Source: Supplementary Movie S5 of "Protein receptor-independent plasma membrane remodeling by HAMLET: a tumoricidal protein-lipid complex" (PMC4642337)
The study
The authors add HAMLET, a complex of partially unfolded human alpha-lactalbumin and oleic acid that kills tumour cells, to protein-free model membranes and to cells, and film how the membranes respond.

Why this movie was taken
It belongs to the experiments following the protein part of HAMLET on giant unilamellar vesicles (GUVs). There are no cells. The vesicles are made of the phospholipid POPC, electroformed in 300 mM sucrose, with the lipid stained by Oregon Green 488 DHPE (presumably the green/yellow signal). HAMLET carries Alexa Fluor 568 on its protein (presumably the red signal), added at 30 µM according to the matching figure. Spinning disk confocal, single merged panel. The printed clock runs from 00:00 to 03:40, read as min:s, about 10 s per frame; how long after HAMLET addition it starts is not stated. The scale bar length is not given for the movie (20 µm in the related figure stills). The caption gives only the movie number, so the colour assignment is inferred from the text.

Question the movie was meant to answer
Does the vesicle change over time with HAMLET present, and where is the labelled protein relative to the lipid?

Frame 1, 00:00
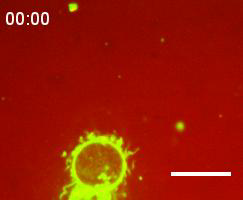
The system is a cell-free membrane: a giant vesicle of POPC, a lipid that forms a fluid bilayer at room temperature, enclosing sucrose solution. With no cytoskeleton or membrane proteins, only bilayer tension, bending stiffness and the area match between its two leaflets set its shape, so an undisturbed single-walled vesicle should be a smooth, thin-walled sphere. HAMLET brings partially unfolded alpha-lactalbumin and oleic acid, and the experiment asks whether these remodel the bilayer and where the protein goes.

The membrane is already far from smooth. The vesicle keeps a round lumen, but its lipid wall is thick and bears buds and short tubules pointing outward, with dense lipid attached at its base and clumps inside. Outward protrusions would fit material inserting into the outer leaflet and expanding its area, probably oleic acid, protein or both. But HAMLET is already present and no earlier frame exists, so some of the extra lipid could be left over from electroformation.

Labelled protein is not confined to the outside: its signal in the lumen is about as strong as in the surrounding solution. In the study's companion Movies S6 and S7, intact vesicles stay clearly darker inside, even a smaller one in S7, so this membrane has probably already let HAMLET through, although haze from lipid above and below may add a little. The lipid signal at the rim is too strong to judge bound protein there, and a merged image cannot show whether thin protrusions carry it.

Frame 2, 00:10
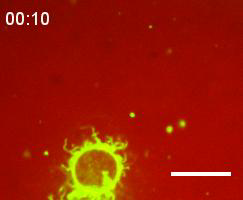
The vesicle is actively giving up membrane to outward tubules. In ten seconds the short buds on its free side have been replaced by longer, curling threads, several reaching well into the solution, while the lumen has become roughly a tenth narrower. Tubes store much area around little volume, so a sphere feeding them must lose enclosed solution, probably through a HAMLET-permeabilised bilayer. A shift of the optical section away from the equator could also narrow the lumen and bring different tubules into view, so one interval does not settle this.

The threads' curled shapes suggest soft, fluid tubes under little tension, as expected if inserted oleic acid or protein expands the outer leaflet. Their thin ends look more protein-tinted than the wall, consistent with bound HAMLET, although weak lipid signal over labelled solution would look similar. Inside, the clumped lipid now appears as a block joined to the wall, either rearranged or sectioned differently.

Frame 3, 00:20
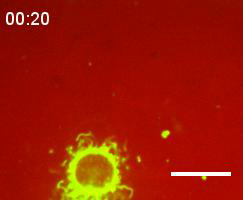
The vesicle keeps converting its body into outward tubes. Its lumen is again about a tenth narrower, in height as well as width, and the outer edge has drawn in slightly while the wall stays thick. A second loss in a row makes real shrinkage more likely, with enclosed solution leaking out as membrane moves into protrusions. Some of the narrowing could still come from the focal plane drifting toward a cap, since the lumen is also hazier with lipid and its internal block has left the section.

The tubules have changed shape and position within ten seconds, including a long hooked one now visible near the base, as expected of fluid, low-tension membrane jostled by thermal motion. Beside the wall lie separate-looking pieces, either shed fragments or tubes crossing the plane. One short rod looks protein-tinted, but image compression gives thin lipid over labelled solution much of that tint, so it does not show that HAMLET binds there.

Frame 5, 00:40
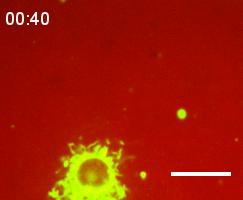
The vesicle goes on losing its enclosed compartment while its lipid stays close by as a thicker coat. The lumen narrows by about a tenth in each ten-second step, in width and height, and is now nearly a fifth smaller than at 00:20. If it is still roughly spherical, that means nearly half the enclosed volume is gone. Such a steady loss fits continuous leakage through a permeabilised bilayer better than one rupture. The thickening wall and the dense lipid spreading up from the base suggest that surplus membrane folds or packs outside, although an oblique cut nearer a cap would also thicken the wall.

The protrusions are not simply lengthening: at 00:30 many were rounded buds and loops, one a ring around a lipid-poor centre, and now short threads dominate. Soft membrane may be switching between tubes and small vesicles, or different protrusions may be crossing the section. Two lipid spots in the lumen came and went, leaving only haze, so they show no lasting inward budding.

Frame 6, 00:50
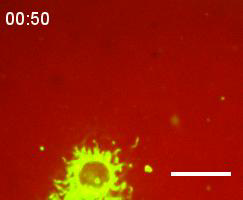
The vesicle is still losing its enclosed compartment, but more slowly for the moment: its lumen is only about a twentieth smaller in diameter. The upper edge of the lumen still follows a smooth circular arc, as it did at the start, while dense lipid flattens its floor. The membrane facing the lumen therefore still rounds itself up, and the surplus area is more probably being drawn off outward into tubes than hanging slack around the solution.

The surplus lipid now stands around the free side as a crown of short, broad-based teeth that merge into the wall, where thin threads lay before. Tubes may be crowding or drawing back into the coat, or the section may cut their thicker bases.

A bent thread lies well clear of the wall, either shed or joined out of plane. In the lumen, a compact lipid spot has replaced the brighter haze, possibly the same body coming into focus, so inward budding remains open.

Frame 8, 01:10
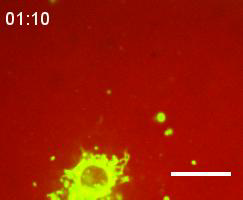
The vesicle keeps losing its enclosed compartment at close to its earlier pace: over twenty seconds its lumen narrows by about a tenth and shortens by nearly a fifth, as the roof sinks toward a floor that stays in place on the basal lipid. If the depth follows, about a third or more of the remaining volume has gone, so the slower step at 00:50 was brief. The roof still follows a smooth arc, so the bounding membrane is drawn in evenly rather than crumpling.

The outer membrane remains fluid. At 01:00 the teeth had given way to long, arching threads, one looping out from the coat toward a faint tail near the earlier isolated thread, so that thread was perhaps a tube joined out of plane rather than a shed piece. Now shorter, linked loops stand on one shoulder, while the opposite flank is smoother. Tubes therefore seem to extend, fold back and perhaps merge, although a shifting section could contribute.

The lumen's compact lipid spot blurred, then gave way to small specks, so lasting inward budding remains unsupported. Lipid globules passing nearby were not seen leaving this vesicle.

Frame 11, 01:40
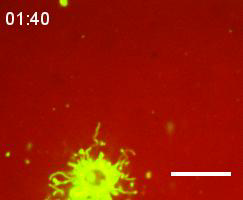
The vesicle is still closing and something is now filling its compartment from within. Over thirty seconds the lumen's outline becomes about a quarter smaller in diameter, with its largest step between 01:20 and 01:30, while its clear space shrinks far more because a rounded lipid body occupies about half of it. The lipid around the lumen keeps roughly its outer width, so the wall thickens as the inner edge retreats. That edge was still a smooth arc at 01:20, which fits membrane passing into a coat of tubes that occupies the vacated space better than a wall crumpling inward. A section drifting toward a cap would also shrink the lumen and thicken the wall.

The lipid body, hazy at 01:20, was round and separated from the wall by a clear gap at 01:30, and a thin gap still marks its far side now. It therefore looks more like an internal vesicle or compact lipid than a bulge of the wall, although it could be joined out of plane. This weakens my doubt about lasting inward membrane, but nothing shows it budding inward.

Outside, long threads appear in new places every ten seconds, and the flanks now bear loops and hooks, so the membrane remains fluid. Faint far ends look redder than their bases, but weak lipid over labelled solution would look the same.

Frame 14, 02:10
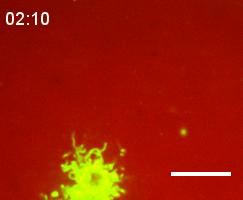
The vesicle has nearly lost its open compartment: the lumen, still divided by the rounded lipid body at 01:40, is now a small hazy patch a little over half as wide. The closure was gradual. The internal body stayed recognisable at 01:50, but its border with the wall was lost by 02:00 and it is no longer distinct. Since a gap had separated the two earlier, the shrinking wall has probably closed around it, or the body has moved out of the section. Continued leakage while membrane passes into the surrounding coat would explain the closure, but the haze could also mean that the section now grazes a cap, so complete collapse is not shown.

Outside, the tubes remain fluid and connected. At 01:50 a long thread forked near the coat and ended in a swollen tip; ten seconds later shorter, wavy threads stood there, and now an arch and a small ring sit on the coat. Forks and arches suggest a joined tubular network, although overlapping tubes could mimic junctions. Faint yellow patches in the coat may mean protein or simply denser lipid, which the saturated lipid signal cannot separate.

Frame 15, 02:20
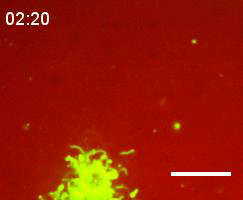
The vesicle's open compartment is still closing, and its remaining membrane now behaves mainly as a soft, branched mass. Within ten seconds the darkest part of the hazy lumen shrinks to about half its area and becomes mottled with lipid. The last enclosed solution may be leaving, or lipid above and below may be blurring into the section.

The arch on the free side persists but is broader and lower, with a second small gap beside it. Its survival for ten seconds while neighbouring threads move favours a tube joined to the coat at both ends over a chance overlap. Its side branch is gone, and a short rod now lies clear of the coat; it may have pinched off, but a tube joined out of plane would look the same. A smooth, rounded lobe has appeared on one flank, perhaps tubes merging or swelling, while the small ring opposite has gone.

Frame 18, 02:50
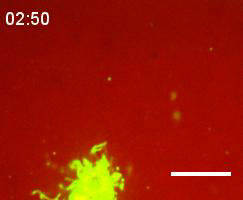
The vesicle has almost finished losing its open compartment. The hazy lumen had already faded to a faint smudge by 02:30 and stays so, while the lipid body around it keeps about the same width and its free side sinks slightly. The shrinking wall and its coat of tubes have probably closed over the remaining space, although lipid above and below the section could hide a small lumen.

The mass now looks slightly more yellow in its centre and near its base. Labelled protein may be gathering there, but lipid stacking beyond the saturation of its signal could look the same.

Its outer membrane is still fluid. The arch survived to 02:30, but by 02:40 a hairpin loop stood out from the coat, perhaps the same tube pulled outward or another entering the section. That loop is now flattened and tilted, with a gap at its base. A faint strand may still link its tip to the coat, so release is not shown. Elsewhere broad teeth replace many threads, though a long, wavy tube persists near the base.

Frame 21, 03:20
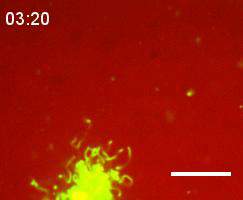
The vesicle has now become a lipid mass with no visible open compartment, yet its surface membrane is still fluid. The lumen's last smudge has disappeared and the lipid body has drawn in by about a further tenth, so membrane is still compacting or passing into tubes, unless the section has drifted off a small remaining lumen.

At its surface, broad teeth give way to scattered short segments by 03:10, then to a dense crown of hooks, loops and curled threads. Coat membrane may be feeding new tubes, or more tubes may be crossing the section.

The flattened loop that looked nearly detached seems to become a branched piece that changes shape but stays beside the coat, which favours a tether and a joined network over release. Farther out, a faint thread now ends in a bright spot, perhaps a small vesicle or a bend of the tube. The yellow patch near the base became distinct by 03:00 and is now strongest. Protein gathering there would explain it, but so would thicker lipid or another lipid body entering at the edge of the field, because the lipid signal is saturated.

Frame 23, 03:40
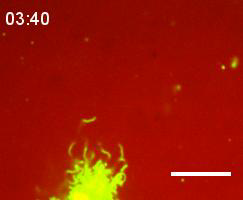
The vesicle ends the movie as a collapsed lipid mass that no longer shrinks visibly, with no lumen reappearing, while its surface tubes keep moving. Compaction and tube motion are thus separate: the first has nearly stopped, whereas thermal motion still bends slack, fluid membrane.

At 03:30 one long tube rises from the coat in an S-bend, close to a curved segment. By 03:40 a short rod lies farther out, trailing a faint strand back toward the coat. Together with the thread and spot at 03:20, this suggests one long tethered tube weaving through the section, though its identity is not certain. A thick lobe on one flank gives way to a small loop and thin branch, so wide and narrow forms may interconvert.

The yellow patch near the base persists, but neither it nor the redder look of faint outer threads proves bound HAMLET, because the lipid signal is saturated in the coat and too weak in the threads to separate from the labelled solution. Without a HAMLET-free vesicle here, this movie alone also cannot prove that HAMLET caused the collapse.

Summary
A POPC bilayer is a fluid sheet whose shape depends on its area, its enclosed volume and the balance between its two leaflets. At 00:00 the vesicle already has a round lumen inside a thick wall bearing outward buds and short tubules. By 00:40 the lumen is about a third narrower. If the vesicle stays roughly spherical, about 70% of its volume has gone, probably by leakage through a permeabilised bilayer. Closure continues with only brief changes of pace. The roof sinks toward a floor that stays in place, and until 01:20 the roof remains a smooth arc, so the bounding membrane is drawn in evenly while surplus area collects outside as a coat of tubes. A rounded lipid body occupies about half the lumen by 01:40. By 02:30 only a faint smudge remains, and by 03:20 no lumen is visible. The lipid body also draws in, with about half its starting area in section at the end, while the tubes on its surface keep bending and looping. Inserted oleic acid or protein could expand the outer leaflet and favour outward tubes. Focal drift may exaggerate the closure.

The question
The movie answers this partly. The vesicle clearly changes: its open compartment shrinks from 00:00 through 00:40 and 01:40 and is gone from view by 03:20, while outward tubes persist to 03:40. Labelled protein fills the solution and, from 00:00, is about as strong in the lumen. Intact vesicles in companion Movies S6 and S7 stay clearly darker inside, so HAMLET has probably entered this vesicle before filming began. Whether it sits on this membrane is not resolved: the coat is saturated with lipid signal, and the reddish tint of thin tubes can arise from weak lipid over labelled solution and image compression. With no HAMLET-free vesicle and no frames before addition, the movie alone cannot show that HAMLET caused the collapse.

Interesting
First, the compartment empties over about two minutes without visible bursting, with protein already inside. In Movie S6 a protein-excluding vesicle instead breaks into clusters between two consecutive frames. Small or transient defects could let solution out here while outward tube formation draws the wall in. I am moderately confident, given possible focal drift. HAMLET bound neutral egg-PC vesicles without measurable dye leakage at neutral pH but disrupted negatively charged ones (PMC2826418), so leakage through neutral POPC is not a given. Z-stacks with inert dyes of several sizes would measure volume and defect size.

Second, a round lipid body appears in the lumen and is separated from the wall by a gap at 01:30, before the wall closes around it. It is probably an internal vesicle or lipid clump, but it could be joined to the wall out of plane. My confidence is moderate to low. A z-stack would settle it.

Third, surface tubes keep moving after the lumen disappears, and arches and faint strands suggest a joined network. Fluidity and compaction therefore appear separable. I am fairly confident of fluidity, less of the junctions. Photobleaching the lipid dye would test continuity. Separate channels, with free protein washed out, would test whether HAMLET prefers tubes. Neither oleic acid nor alpha-lactalbumin alone changed vesicle shape in earlier work (PMC2826418); repeating those controls on POPC would show whether tubulation needs the whole complex.

